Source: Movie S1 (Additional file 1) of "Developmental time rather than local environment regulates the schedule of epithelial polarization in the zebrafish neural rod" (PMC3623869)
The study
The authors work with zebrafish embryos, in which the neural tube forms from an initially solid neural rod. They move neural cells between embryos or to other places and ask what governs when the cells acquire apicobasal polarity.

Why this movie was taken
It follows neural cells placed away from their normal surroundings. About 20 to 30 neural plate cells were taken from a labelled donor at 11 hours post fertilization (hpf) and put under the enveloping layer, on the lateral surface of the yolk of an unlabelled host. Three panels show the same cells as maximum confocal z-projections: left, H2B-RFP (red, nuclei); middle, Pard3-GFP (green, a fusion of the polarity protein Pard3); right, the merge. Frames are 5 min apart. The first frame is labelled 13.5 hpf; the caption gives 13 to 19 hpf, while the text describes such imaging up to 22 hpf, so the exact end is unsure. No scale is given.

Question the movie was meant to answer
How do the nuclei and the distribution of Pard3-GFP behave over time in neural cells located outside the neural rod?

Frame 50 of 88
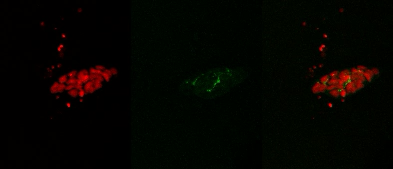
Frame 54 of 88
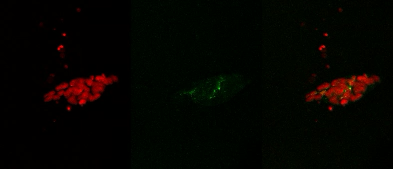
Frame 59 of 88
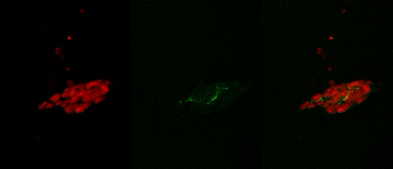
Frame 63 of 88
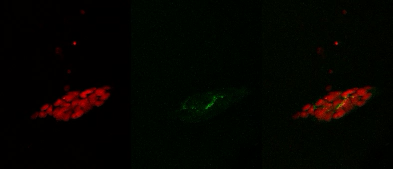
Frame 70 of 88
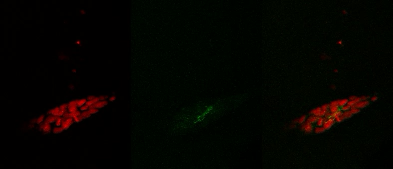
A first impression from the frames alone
A single-source clump of neural cells builds a midline-like plane with two facing rows of nuclei, without a left and right half to meet. Seen: diffuse Pard3-GFP becomes puncta, then one interior line (frames 50, 59-63, 77-81), and nuclei end in two rows facing it. Known: in the normal rod this plane arises where left and right halves meet, at about this stage. Inference: mirror-symmetric apical organisation and its approximate timing may come from contact among donor cells plus a carried-over clock, needing neither the midline nor opposed tissue halves. Caution: visible H2B-RFP falls late, so tilt or cells leaving the imaged depth exaggerates the two rows.

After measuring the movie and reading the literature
Displaced neural cells build their own central seam
In the one filmed graft, zebrafish neural cells moved onto the yolk gather a polarity protein into one internal seam, as the source paper reports; the two neat rows of nuclei beside it last about 30 minutes and appear as labelled cells disappear from view, so they may be only a slice through a cyst.

What cannot be settled comes first. This is one graft, seen as a maximum projection, with no membrane label, no z-stack and no ectopic graft in the other three movies. Whether cells on both sides place apical ends at the line, whether donor contact or a clock causes it, and whether opposed halves are needed are all untested here.

What is seen, in 1 of 1 graft: bright Pard3-GFP goes from 29 scattered pieces to 3 or 4, with about 90% of the bright signal in one structure. It lies about twice as deep as random pixels. A stricter test moving the whole pattern rigidly is below 0.05 in 4 of 6 frames tested from 50 to 81, and not at frames 63 and 70. The first line, around frames 51-55, is steep and then kinked, with a second patch to the left. It ends near the long axis as the graft thins, but random placement inside the outline explains those angles: none of 34 frames is exceptional. I therefore drop any claim of active straightening.

The two rows are real but brief: a sustained central gap in nuclear signal in frames 75-81, 7 of the 32 frames claimed. Just then visible area falls by a third and summed red by half from frame 67 to 82, while nuclei stay nearly as bright, so nuclei are leaving the view. A thinner slice of an elongated cyst would look like two rows, and the paper's later clusters have nuclei all round a lumen. Against this, the rows fade by frames 83-85 while loss continues. A true two-sided slab remains possible.

The broad inference, polarity on time without the midline, is the source paper's own conclusion, drawn for this graft in Fig 1C and in the movie legend. Donor-age control is tested in Fig 2 within the rod. The further step, that a precise plane needs no opposed halves, goes beyond the evidence: the authors call ectopic lumens more variable and propose that meeting left and right cells help set the normal plane. Blocking division abolished independent lumens in another graft type, though they hold that polarity does not need the midline-crossing division.

Timing: 88 frames at 5 minutes reach about 20.75 hpf, yet the last is stamped 19 hpf, so the row stage cannot be timed securely. What is left as new is only the brief two-row appearance.

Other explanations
(1) True bilateral slab, two opposed sheets with a planar apical interface (about 15%). For: dip 0.50 with the green line between the rows. Against: sustained in only 7 frames during signal loss; alignment no better than confinement (0 of 34 frames); authors call ectopic lumen shape much more variable than the midline.
(2) Line is only overlapping puncta at different depths (about 3%). Against: one connected structure over more than 20 frames; stills of other clusters show central Pard3 and ZO-1. Not excluded in 3D for this graft.
(3) Bleaching or display scaling (about 2%). Red p99.9 falls 253 -> 184 by frame 61, so there is some fading, but fading cannot gather green into a line; no repeated frames.
(4) Mirror-symmetric divisions seed the seam (a mechanism compatible with the main explanation). For: blocking division takes independent lumens in old-in-young grafts from about 22% (n=41) to about 0% (n=31), read from Fig 5F. Against as a requirement: authors state polarisation is independent of the C-division. Condensed figures in frames 73-82 come after line onset and were not scored.
(5) Graft elongation or host tissue sets the line's final direction: favoured over any active alignment by a check, but not tested.

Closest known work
Nearest: PMC3623869 (source; opened, text and Figs 1, 2, 3, 5): same graft, same conclusion. Left as new: only a description of the brief two-row appearance.
PMC2791883 (opened, passages): mirror-symmetric divisions organise ectopic apical planes in embryos with defective planar cell polarity; in situ, not transplanted.
PMC9753465 (opened, passages): mouse ES-cell clusters form a central apical site through cadherin adhesion without division; different cells.
PMC5994761 (opened, passages): without N-cadherin, neural cells form rosettes round miniature lumens rather than an opposed midline; mutant in place.
PMC3545300 (Buckley 2013; not in the open collection, not read).
PMC3554725 and PMC7774892 (abstracts only): human neuroepithelial cysts with one lumen; two opposing apical surfaces made de novo in the zebrafish neural tube.

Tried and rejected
Active straightening of the seam along the graft's long axis: my own earlier lead, rejected as unsupported, because random placement within the graft outline explains the angles (0 of 34 frames at p<0.05). The angle trend itself is stable at three thresholds from frame 58 on, but at frames 54-57 it depends on threshold. The random-pixel depth null was too lenient since signal clumps, so a rigid-pattern null was added. Nuclear counts per side are coarse. Duplicates, saturation and panel offset were checked; bleaching versus loss from view. Searches found no ectopic zebrafish graft described as a two-row plane.

